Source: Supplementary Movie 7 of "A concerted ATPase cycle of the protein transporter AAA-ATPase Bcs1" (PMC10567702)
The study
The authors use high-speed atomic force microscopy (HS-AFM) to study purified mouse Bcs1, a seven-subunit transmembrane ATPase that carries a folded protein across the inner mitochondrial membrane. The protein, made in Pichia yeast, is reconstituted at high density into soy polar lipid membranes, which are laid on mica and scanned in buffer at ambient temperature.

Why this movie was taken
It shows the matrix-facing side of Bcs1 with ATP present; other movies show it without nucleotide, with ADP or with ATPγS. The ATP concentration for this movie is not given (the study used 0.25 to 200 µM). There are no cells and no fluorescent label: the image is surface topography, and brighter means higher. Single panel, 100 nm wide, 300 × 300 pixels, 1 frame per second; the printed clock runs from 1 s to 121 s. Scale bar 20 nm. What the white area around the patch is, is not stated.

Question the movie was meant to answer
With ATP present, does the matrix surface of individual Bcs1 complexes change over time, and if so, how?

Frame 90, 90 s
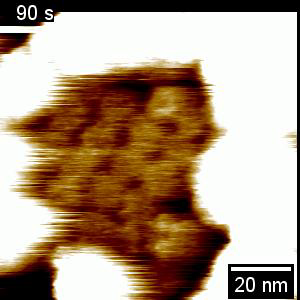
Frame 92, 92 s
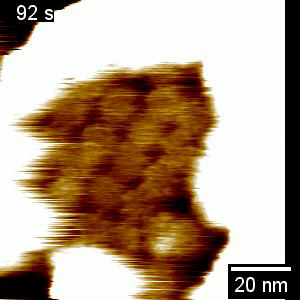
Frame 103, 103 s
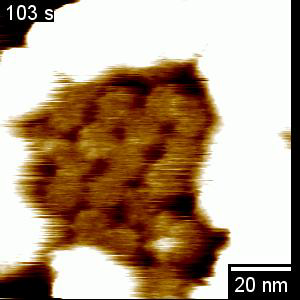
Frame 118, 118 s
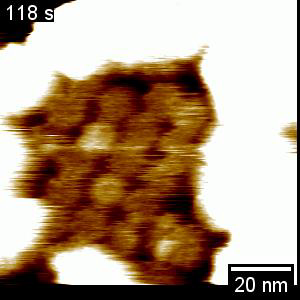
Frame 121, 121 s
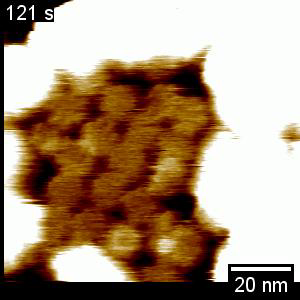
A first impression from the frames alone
A second ring shows a persistent compact high spot late in the movie. The left-interior ring carries a one-sided high spot from the first second. In the sampled frames from 103 s on (103, 107, 110, 117, 118, 121 s) the adjacent left-edge ring shows a similar small spot that stays put while the rest of the ring is low. It is weak or absent there at 1-11 s, with only diffuse brightening around 76-80 s and 97-100 s. The asymmetry is therefore not unique to one ring and may be acquired during recording. Guesses are one or two subunits held up, a stuck peptide or lipid, or tip-induced damage. The ragged margin nearby lowers confidence.

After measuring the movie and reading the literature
A small bump appears on one Bcs1 ring
During this recording one more protein ring gains a small fixed bump; similar late bumps occur in another ATP movie and on one ring without nucleotide, so scanning damage or stuck material is more likely than a step of the enzyme's cycle, though the cause was not tested.

What could not be tested comes first: there is no force series, wash or trace/retrace pair, so the cause of the bump is unknown. What can be tested is whether it is there, and whether it needs ATP.

Bcs1 rings here mostly lie low, in the state the authors assign to bound ATP, and flash high as whole rings. Late on, one ring at the left margin carries a small bump while the rest of it is low, like one its neighbour has from the start. Comparing only frames with the ragged margin at the same place, the bump's contrast was 15 to 49 units up to 80 s and 182±26 at 101-121 s; 0 of 57 frames up to 70 s reach the lowest of 10 late frames. A dip separates it from the margin and it does not follow the margin, although the fixed measuring disc limits that test. It did not brighten when the neighbour went fully high at 118 s, which argues against a double-tip copy. So the observation stands for one ring. A weaker maximum was already at nearly the same place in frames 1-40 (54 against 155), and the onset is hidden because the margin covered the site during 81-100 s.

In Movie 5, 4 of 7 late spots were absent for 200 s and then reached 156-312 units; the 7 were selected for being strong late, and 3 of 7 do not fit a late appearance. In apo Movie 2, one ring gained a compact spot after streaked scan lines crossed it (by eye). That single case suggests that ATP cycling is not required. In Movie 3 a one-sided bright ring is there from the start. Automatic counts do not rise in Movies 4 or 6, so I do not claim a general build-up.

I favour a scanning-history defect or a deposit (about 0.70). Published work shows that HS-AFM tips can disrupt strong protein binding, and that apo Bcs1 has uneven, loosely held subunits. Against permanent damage, all four rising Movie 5 spots weaken again at the end, three by about half or more, and the apo spot partly recovers. A raised subunit within the cycle (0.09) and a tip change (0.08) remain possible.

In the parts read, the source paper does not mention such spots. Its figures show selected rings and sevenfold averages, and a reviewer questioned that averaging. The practical point is modest: a bright patch on one side of a ring late in such a movie should not be read as a step of the cycle without a control.

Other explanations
(a) Margin streak alone: 0.08. For: same rows as the ragged edge; contrast tracks edge position over all frames (rho 0.55). Against: still present at matched edge positions, with a dip between spot and margin.
(b) Double-tip ghost of the neighbour's spot, one ring spacing away horizontally: 0.03. Against: when the neighbour goes fully high at 118 s the second spot does not brighten (160, after 221 at 117 s), though row levelling could mask a rise; and the neighbour had its spot for 100 s with no comparable ghost.
(c) Tip change revealing an existing feature: 0.08. For: weak precursor, and four other small late maxima (55-75 units) not found early (the late average has fewer frames, so more noise). Against: the neighbour's spot barely changes (122 to 143) or falls (183 to 134).
(d) Subunit held up within the ATP cycle: 0.09. For: height close to the ATP-to-apo step; reversibility of similar spots elsewhere. Against: one similar spot in apo; it lasts about 18 s or more; subunits are not resolved here.
(e) Bound peptide or substrate-like protein: 0.02. No substrate appears in the Methods passages read; a co-purified peptide is not excluded.

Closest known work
Nearest: PMC11143374 (opened, passages). Cryo-EM of mouse Bcs1 in turnover finds uniform ATP or ADP rings; apo Bcs1 without imposed symmetry has uneven subunits with crevices and tends to dissociate; substrate sits off-centre on one or two subunits. Same: an uneven ring of the same protein. Differs: an ensemble structure, not a bump appearing on one ring over time. What is left as new is only one time-resolved example of a compact bump on a low ring, of unknown cause.
PMC10567702 (source, opened): same data, whole-ring switching only.
PMC12219900 (opened, passages): yeast Bcs1 with Rip1 bound asymmetrically; cites the source HS-AFM but has no such bump in the passages read.
PMC7496922 (opened, passages): the HS-AFM tip disrupts biotin-streptavidin binding even under gentle scanning. Same: tip effects on proteins. Differs: loss of protein, not a gained bump.
PMC5984625 (ClpB) and PMC6917787 (Abo1): seen as search results only; asymmetric AAA rings by HS-AFM.

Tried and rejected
The first local registration script failed on a library argument and was replaced by a direct correlation search. The raw time course rises in 81-100 s, but that is the margin, so edge-matched frames were used. A general spot counter gave, in six successive blocks, 2,3,4,4,3,5 (this movie), 1,13,12,11,14,14 (Movie 5, first block blurred), 9,12,8,11,9,9 (Movie 6), 3,4,3,3,2,4 (Movie 4); it also marks border points and whole bright particles, and it does not show a steady general increase. The earlier wording that spots accumulate across movies is therefore dropped. Not run: early-selected spots followed forward in Movie 5 as a control for selection; traced contrasts in Movies 2, 3, 4 and 6. Movies 1 and 8 (other face) not opened (five-movie limit). Literature searches for tip damage gave mostly instrument papers.

